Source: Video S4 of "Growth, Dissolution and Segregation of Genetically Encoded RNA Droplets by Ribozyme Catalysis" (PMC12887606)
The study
The authors make cell-free droplets from four-arm RNA nanostars, transcribed from a DNA template and held together by kissing loops. They build ribozyme cleavage sites into the nanostars and test how ribozymes affect the droplets. Single droplets are held in photopolymerized hydrogel cages with side inlets for reagents.

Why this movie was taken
It tests a hairpin ribozyme (HPRz) made in situ. The caged droplet (DrA-HPRz) carries the HPRz target site. At time 0, in vitro transcription mixture containing the DNA template for HPRz is added. Red is malachite green dye bound to the malachite green aptamer in the nanostars (excitation 640 nm), overlaid on brightfield (grey). Single-panel confocal timelapse, one frame per 15 min, 0 to 16 h, clock at top left. Scale bar 50 µm.

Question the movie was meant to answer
How do the size and appearance of a caged droplet change over time after the ribozyme-transcribing mixture is added?

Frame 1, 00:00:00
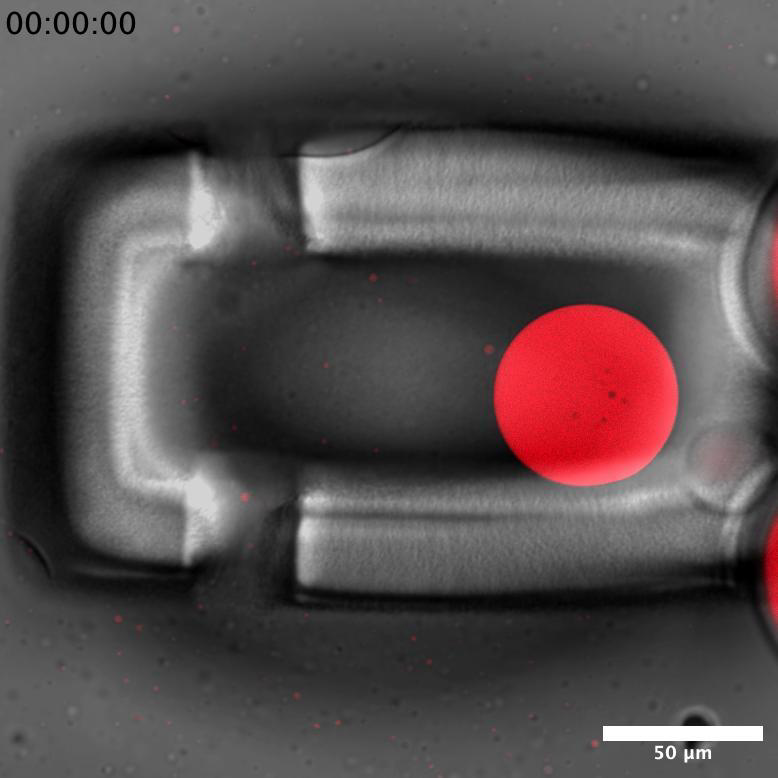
The droplet is an RNA condensate. Four-arm nanostars bind one another through kissing loops at their arm tips, and because each star has several weak, reversible contacts, they condense into a dense network that can still rearrange. Each nanostar also carries a malachite green aptamer, which makes the bound dye fluoresce, so the signal reports folded, dye-bound aptamer RNA.

The experiment tests whether a catalyst made on the spot can dismantle this network. Polymerase in the added mixture must transcribe the hairpin ribozyme, which then has to fold, enter through the hydrogel inlets, pair with its target site and cut the RNA backbone. A cut that separates a kissing loop from its star should lower the star's valence and weaken cohesion. Any effect should therefore lag behind addition while ribozyme accumulates.

At time 0 the network looks intact: the caged droplet is about 57 µm across, with a sharp, round outline, as expected for a liquid shaped by surface tension. Its aptamer signal is strong and broadly even, so nanostars fill it throughout. The few small dark spots are probably pockets of dilute phase or excluded material, present before much ribozyme could exist. Smaller droplets nearby and larger ones outside the cage show that the RNA is still phase-separated.

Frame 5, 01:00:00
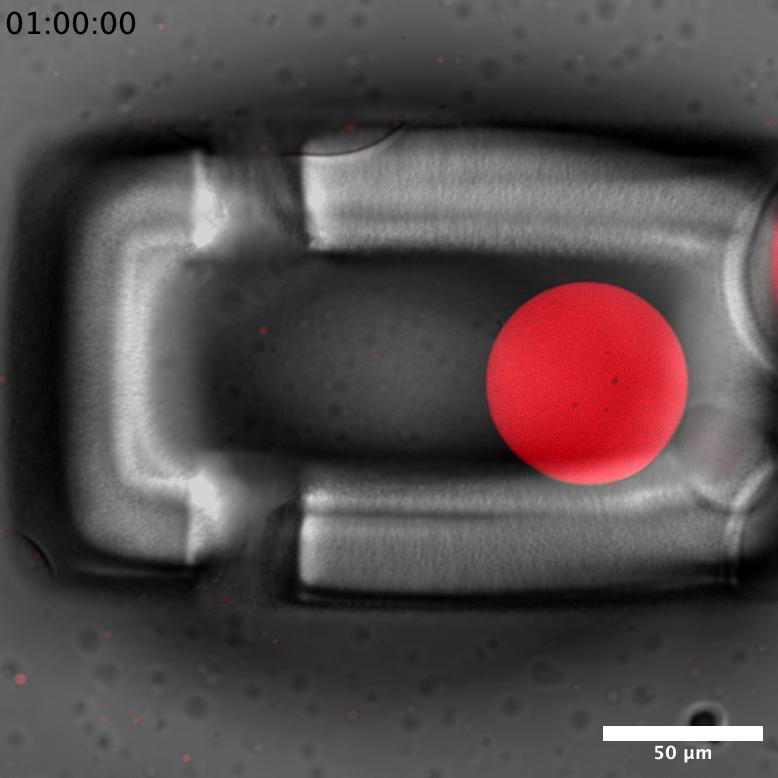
The condensate is growing, probably because the added mixture is making new nanostars as well as ribozyme. The caged droplet widens steadily from about 57 to 63 µm, roughly a third more volume if it is spherical, and keeps its sharp, round outline. Its aptamer signal dims by less than a tenth, so the signal summed over that larger volume rises by about a fifth. Water uptake alone would dim the signal enough to keep the sum level. Around the cage, fine labelled specks give way to fewer, larger droplets, as condensation of new RNA and fusion would produce.

The authors also attribute this growth to droplet RNA transcribed alongside the ribozyme. Similar nanostar droplets trap the DNA they were made from (PMC13680278), so leftover template is a likely source. Polymerase could use it at once, which would explain growth in the first 15 minutes, without the lag expected of ribozyme. In a companion movie, a droplet given ready-made ribozyme shrinks from the start. The modest dimming suggests that the network also takes up some water, or that dye is shared among more aptamers; bleaching could contribute.

The dark pockets shrink or fade, probably as trapped dilute phase merges with the network or leaves focus.

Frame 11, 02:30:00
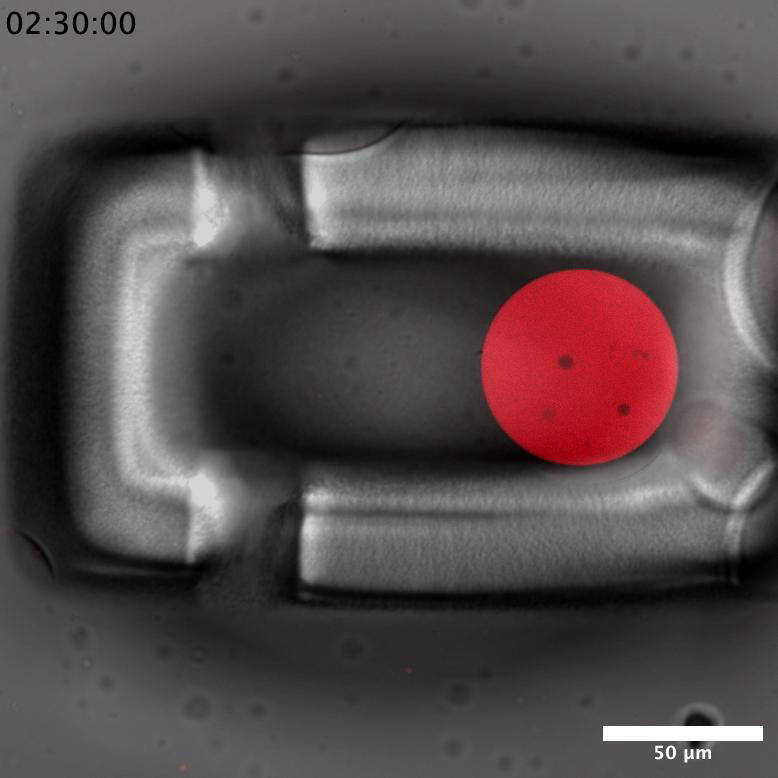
The condensate has stopped growing and begun to lose RNA, probably because ribozyme cleavage now outpaces the supply of new nanostars. The caged droplet peaks at about 63-64 µm near 01:30, eases slightly by 02:00, then falls to about 61 µm by 02:30, roughly a tenth of its volume if it is spherical. Simple water loss should concentrate the aptamers and brighten the signal, but it keeps dimming, and the signal summed over the volume drops by about a fifth. Nanostars or their fragments are therefore probably leaving, although bleaching or dye loss could contribute. A very faint signal also begins to appear in the surroundings, as released fragments that still bind dye would give.

The old dark pockets almost vanish by 02:00. New ones then appear, the largest about 5 µm across by 02:30. They are probably vacuoles of dilute phase opening where cut nanostars have too few kissing loops to stay in the network. In the companion movie with ready-made ribozyme, vacuoles open within about 45 minutes, so their later start here fits the time needed to transcribe enough ribozyme, though cleavage itself is not seen.

The sharp, round outline shows that the remaining network is still cohesive. Outside the cage, small labelled droplets become scarcer, which dissolution, fusion or settling could cause, and the large neighbour's signal recedes, through dissolution or drift.

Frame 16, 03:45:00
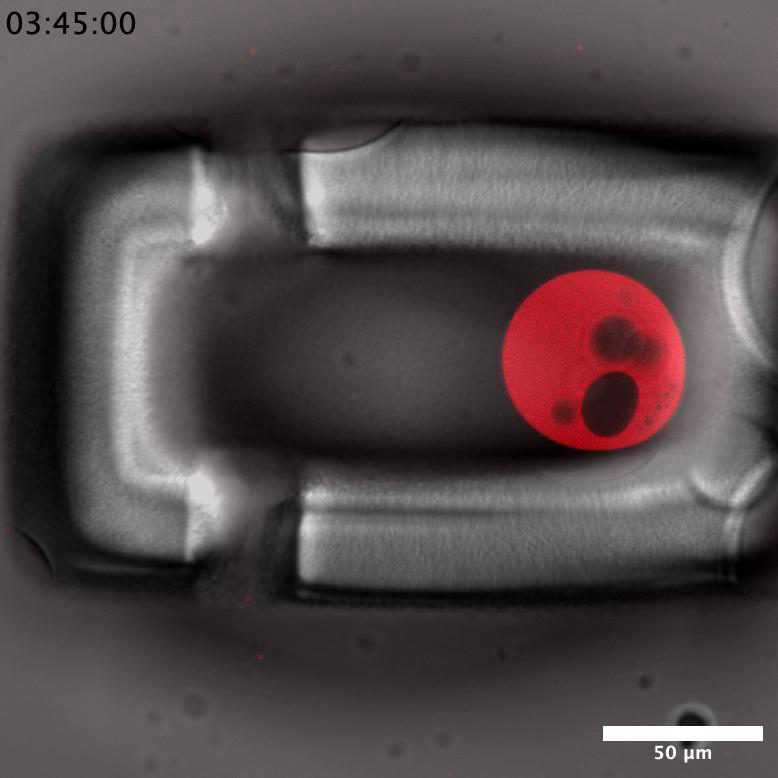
The condensate is now hollowing out from within as well as shrinking. More vacuoles open through its interior by 03:00, then give way to fewer, larger ones, the biggest about 20 µm long by 03:45. Some look paired or elongated, as merging pockets would, so coalescence probably joins continued swelling. This strengthens the vacuole reading: cut nanostars with too few kissing loops may separate inside faster than they can diffuse out, and their trapped fragments could draw in water.

Outer diameter falls from about 61 to 57 µm even as these cavities grow, so dense network is being lost. The RNA between them stays bright and sharply bounded, and faint aptamer signal seems to rise in the surroundings, consistent with released fragments that can still bind dye.

A small neighbouring droplet touches the rim in projection at 03:30 and is gone by 03:45, when the main droplet has shifted its way and holds a string of tiny pockets on that side. They probably fused, trapping dilute phase, so the network still flows.

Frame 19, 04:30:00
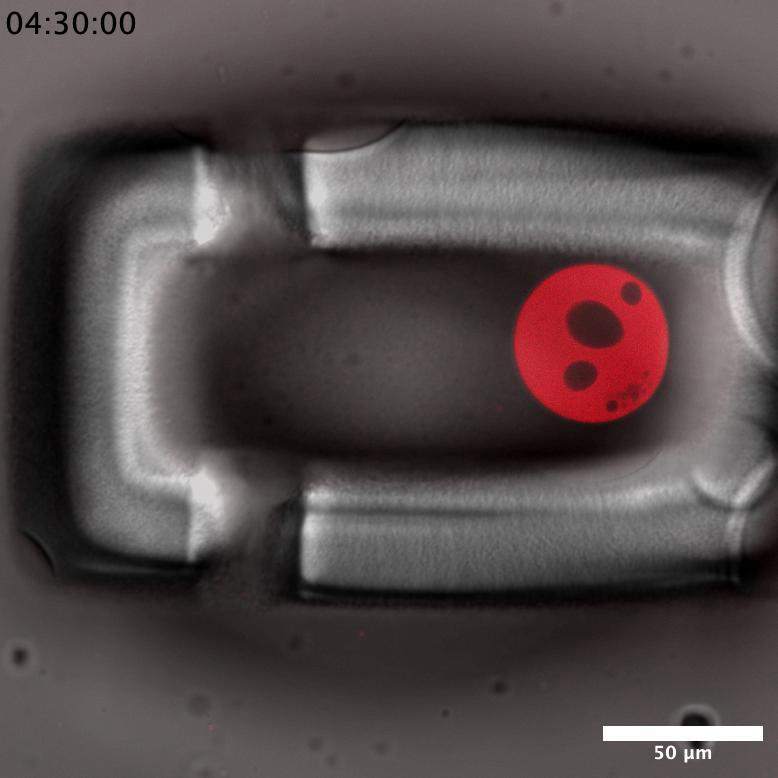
The condensate loses volume abruptly, probably because its largest vacuole has emptied through the rim. By 04:00 two big vacuoles are joined by a neck, and by 04:15 they form one oval cavity about 30 µm long, with only a thin layer of RNA between it and the outside. That confirms vacuole coalescence. Rounding this slowly means the network flows but is very viscous.

At 04:30 the cavity is gone, and the outer diameter, which had eased from about 57 to 54 µm, drops to about 49 µm, roughly a quarter of the volume if spherical. The rim collapses inward by about 5 µm on the side where the cavity lay, while the opposite rim moves little, as local emptying predicts. Expulsion itself is not caught, but in DNA nanostar droplets cut by enzymes, vacuoles pop when they reach the surface and then deflate quickly (PMC10275875). The cavity's volume covers about a third of the loss, so other vacuoles or dissolving network must supply the rest, unless the cavity extended further in depth.

The remaining RNA does not dim and seals into a smooth, round outline, so it is still cohesive. Two other vacuoles, about 18 and 11 µm, faint and out of focus at 04:15, now lie in the section, and tiny pockets persist near the rim.

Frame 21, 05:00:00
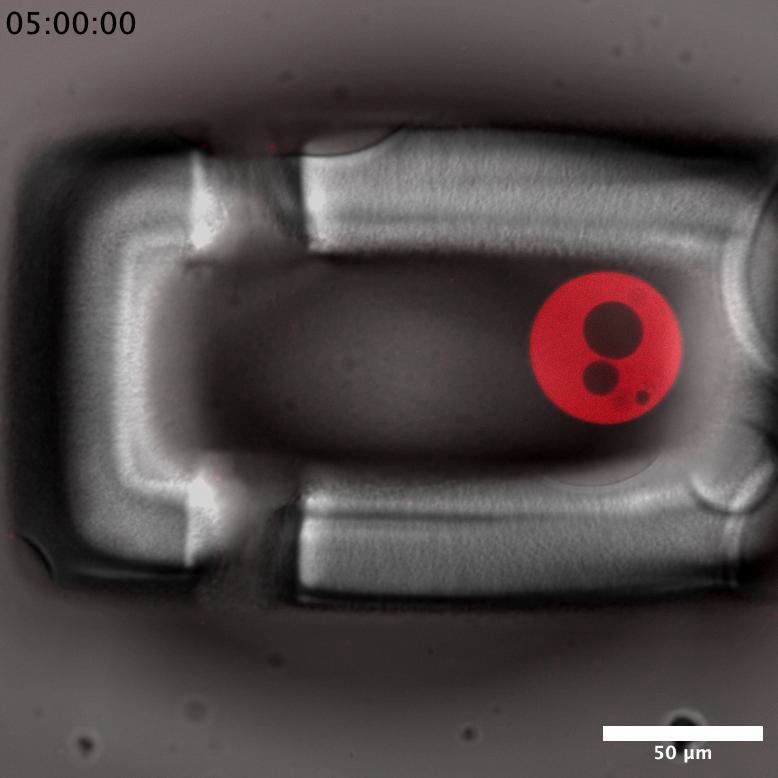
The condensate has returned to slow loss after the sudden drop, while its remaining vacuoles relax and enlarge. The outer diameter slips only from about 49 to 48 µm and the aptamer signal dims slightly. This contrast supports the idea that a discrete expulsion, not faster dissolution alone, caused much of the earlier loss.

Surface tension rounds the main vacuole: an oval of about 19 by 14 µm becomes nearly circular by 04:45 and about 19 µm across by 05:00. Its neighbour rounds too, at about 11 µm. Rounding within roughly 15 minutes shows that the network is still a viscous liquid. The larger cross-sections fit continued inflow of water and cut fragments, though a shift in focal plane could contribute.

Only a thin RNA film now separates these two vacuoles, so they may merge next. A third, about 7 µm wide near the rim, fades to a blurred ghost at 05:00, so it probably left focus instead of emptying.

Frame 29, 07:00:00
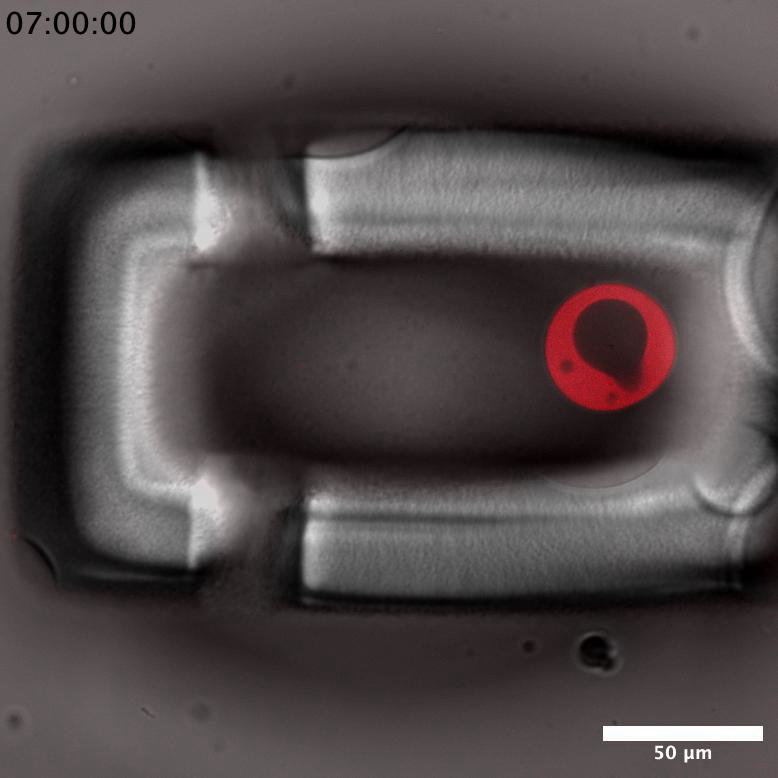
The condensate is dissolving steadily while vacuoles inside it keep growing and merging. Outer diameter falls from about 48 to 40 µm without another drop as abrupt as that at 04:30. Allowing for the visible vacuoles, about half the dense RNA is lost, probably as cut nanostars leave through the rim and into the cavities. The aptamer signal dims further, though bleaching or dye loss could add to this.

The predicted merger is visible at 05:15 as a pear-shaped cavity, rounded by 05:30 to about 21 µm. Merging those two alone should give about 20 µm, and the cavity reaches about 22 µm by 06:15, so inflow or further mergers probably contribute. A second vacuole, emerging at 05:30, reaches about 12 µm, blurs out of focus, then joins the main one by 07:00. Small new pockets keep appearing, suggesting continuing demixing.

The outline stays round, so the shell is still cohesive. Outside the cage, a large labelled droplet drifts past at 05:15-05:45 with vacuoles of its own, so hollowing is not peculiar to the caged droplet.

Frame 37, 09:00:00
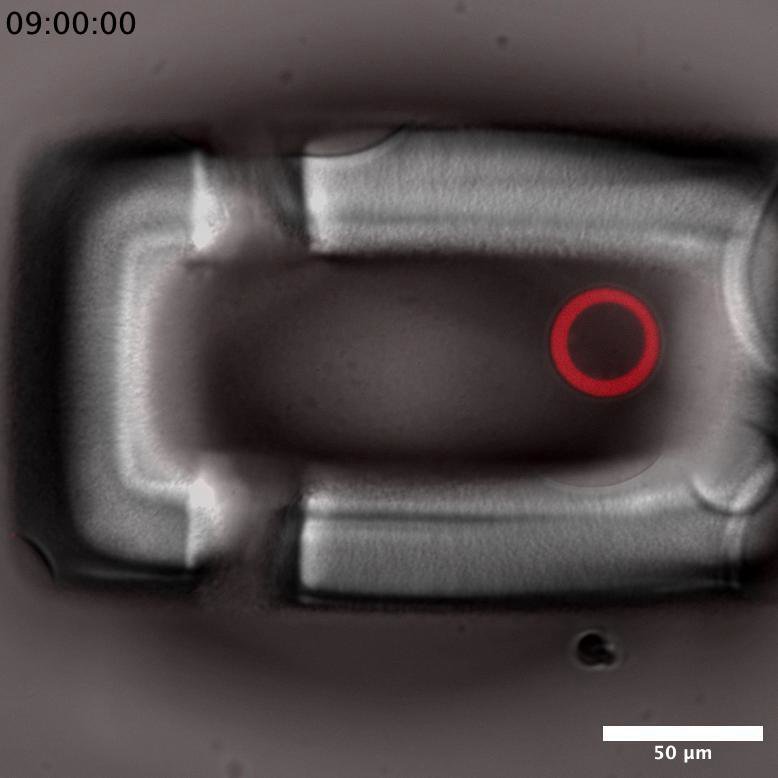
The condensate has become a single-vacuole shell, and that shell is thinning as RNA leaves it. The last merger's tail retracts by 07:15, leaving a slightly off-centre, nearly round cavity, and the small satellite pockets vanish, probably absorbed or out of focus. By about 08:00 the cavity is round and nearly concentric, so the dense RNA still flows and rounds under surface tension.

Outer diameter falls steadily from about 40 to 34 µm, but the cavity holds at about 24-25 µm after 07:15. The shell thins to just under 5 µm, losing roughly half its remaining dense RNA if the geometry is spherical. The steady cavity means inflation has stalled: fragments and water probably now cross the thin shell about as fast as they enter the cavity. Shorter escape paths could also explain why no new pockets appear, since cut nanostars can leave before demixing.

The aptamer signal dims only slightly and stays even, so the surviving network is still dense and cohesive, with no visible rupture.

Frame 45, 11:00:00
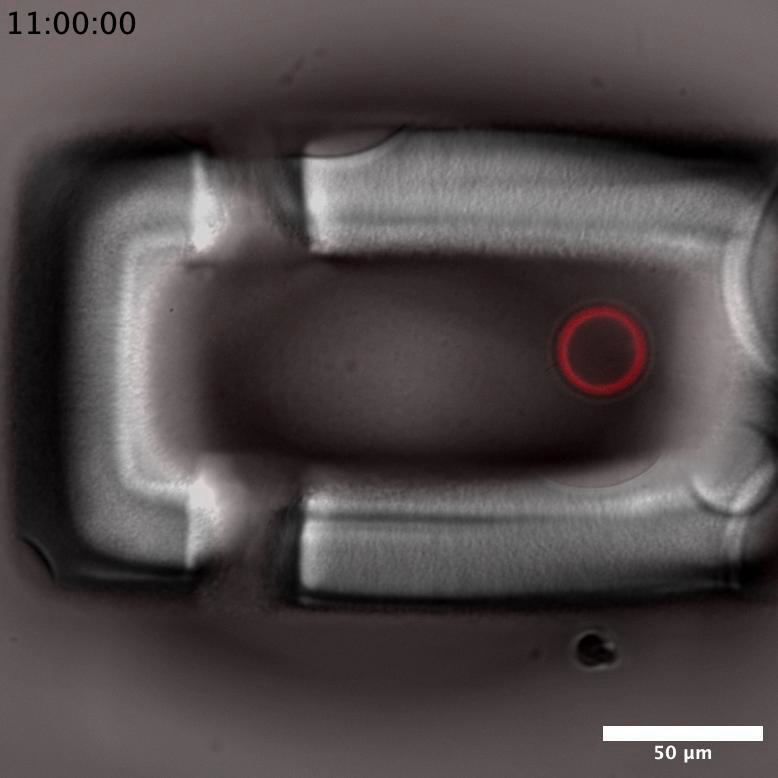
The RNA shell keeps losing material around its single vacuole, which may be starting to deflate. From 09:00 to 10:30 the outer diameter falls from about 34 to 29 µm, the wall thins from just under 5 to about 3.3 µm, and the cavity eases from about 24 to 22 µm. A section slipping off the equator should make the wall look thicker, so this thinning is real. Surface tension in the wall probably squeezes water and cut fragments out through an increasingly leaky mesh. In the companion movie with ready-made ribozyme, a similar shell also thins around a cavity of nearly constant size that later narrows.

By 11:00 the outline and cavity narrow further, to about 28 and 21 µm, but the wall no longer thins, and the brightfield rim, at about 31 µm, stands farther outside the aptamer signal than before. The section may now be leaving the equator, so the latest deflation is less certain. About half the dense RNA present at 09:00 is gone if the shell is spherical, with no sudden drop that would indicate rupture. It stays round and closed, so enough kissing loops still connect the remaining nanostars.

The aptamer signal now dims by about a third, mostly after 10:00. The network may be loosening, but optical blur in so thin a wall, bleaching or dye loss could contribute.

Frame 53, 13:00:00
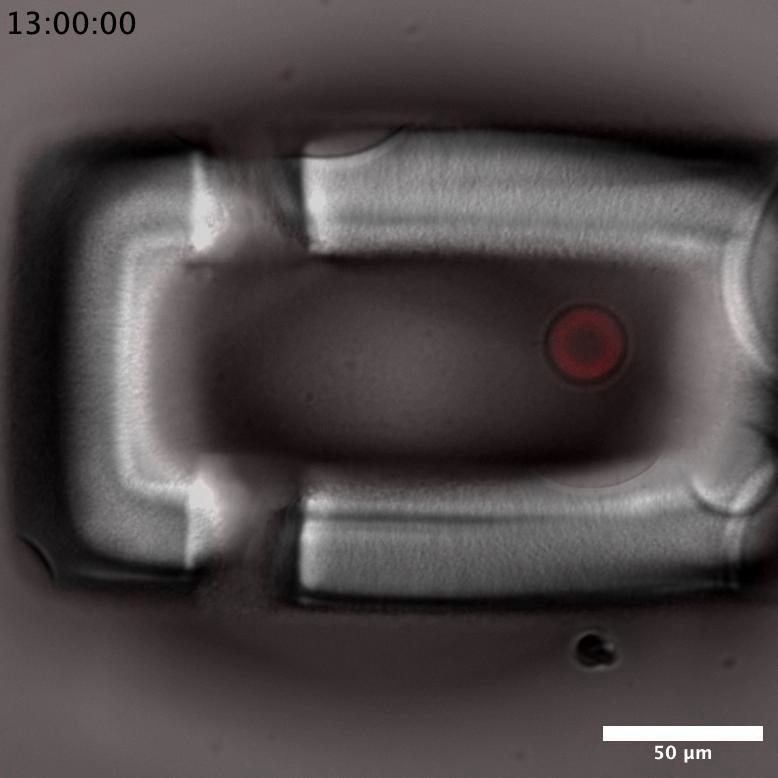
The shell is still losing RNA, but its apparent filling-in is probably partly a change in where it is sectioned. Its aptamer signal falls by about half, and the labelled outline narrows steadily from about 28 to 21-22 µm. From about 11:45 the ring broadens inward, leaving only a small, blurred, dim centre at 13:00.

Meanwhile the brightfield rim narrows from about 31 to 26 µm and sits increasingly outside the aptamer signal. That mismatch suggests the confocal section is cutting the shell away from its equator. The cage stays equally sharp, so the droplet has probably changed height while the focus held. A shrinking droplet resting on the cage floor would sink as its radius falls, but by less than 5 µm since 09:00, whereas a ring this much smaller than the rim needs roughly 7 µm. It also slides about 5 µm away from the cage's end wall, so it may have settled lower as well. I would not read a true wall thickness or cavity size here.

Real changes could contribute: further vacuole deflation, or a loosening network that takes up water and spreads fewer aptamers through a wider wall. The latter would fit too few remaining kissing loops, though bleaching or dye loss also dims the signal. The outline stays round and unbroken, so the droplet remains cohesive, with no visible rupture.

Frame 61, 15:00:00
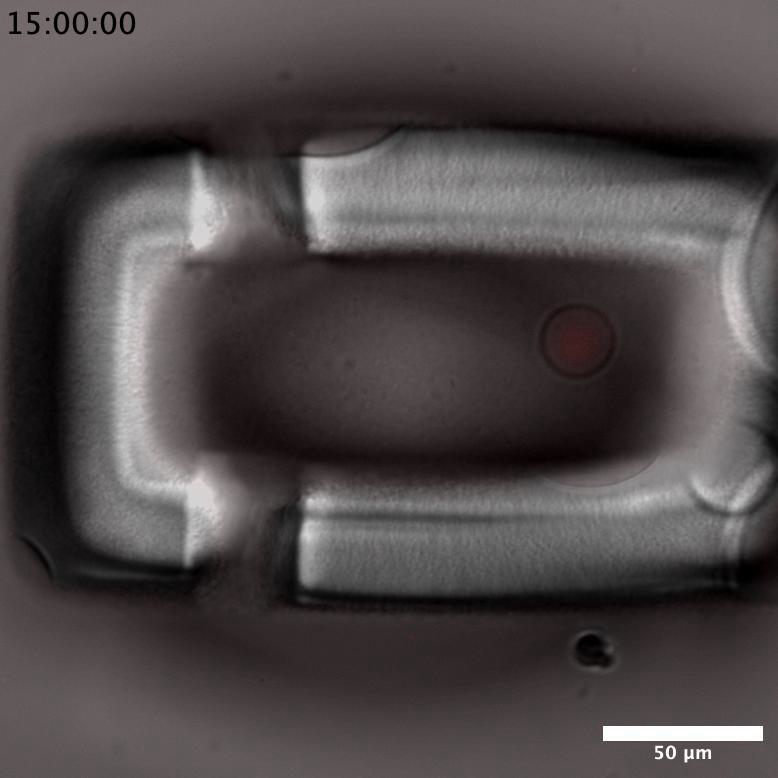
The RNA droplet is still shrinking slowly, but whether its vacuole survives can no longer be read. The dim centre fills in gradually, nearly level by about 14:30, and the aptamer signal becomes a weakening disc, brightest in the middle and fading before the brightfield rim by 15:00. That pattern fits a confocal plane grazing the cap of a curved shell, as suspected earlier. A collapsed vacuole is also possible: the dense RNA estimated at 11:00 would pack into a solid sphere about 23 µm wide, close to the present rim, although continued loss since then would make such a sphere smaller.

The rim narrows only from about 26 to 24 µm, so the strong dimming overstates RNA loss. Continued cleavage and escape of nanostars probably contribute, as could swelling of a weakly linked network, bleaching or dye loss. The smooth, round rim, with no visible rupture, shows that a cohesive remnant survives.

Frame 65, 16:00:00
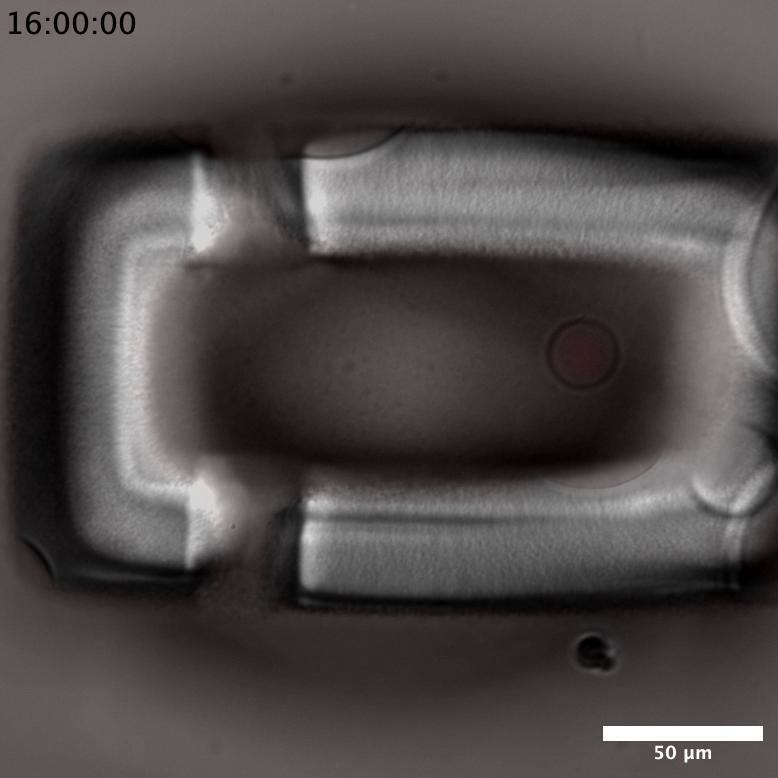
The RNA droplet is still slowly losing material and ends the movie as a small, cohesive remnant. Its brightfield rim narrows from about 24 to 23 µm, a pace similar to the previous two hours, so dissolution has not clearly stopped. The aptamer signal fades to a faint central disc, but the smooth, closed rim shows that a phase boundary survives. Grazing confocal sectioning still prevents me from reading the remaining RNA, or whether a vacuole persists, from that brightness.

The remnant encloses about 5% of the droplet's peak volume. Overall, growth fits early synthesis of new nanostars, while internal vacuoles, coalescence and shell thinning fit gradual loss of kissing-loop connections as ribozyme accumulates. Slow late loss may reflect exhausted transcription, some continuing supply of nanostars, or cut ends being rejoined, since hairpin ribozymes ligate as well as cleave (PMC4478344). Among the companion movies, ready-made ribozyme alone produces vacuoles and then a thinning shell, whereas a caged droplet without added ribozyme stays solid for 22 h. These support cleavage as the cause, but this movie has no control with the same mixture and an inactive ribozyme or missing target site.

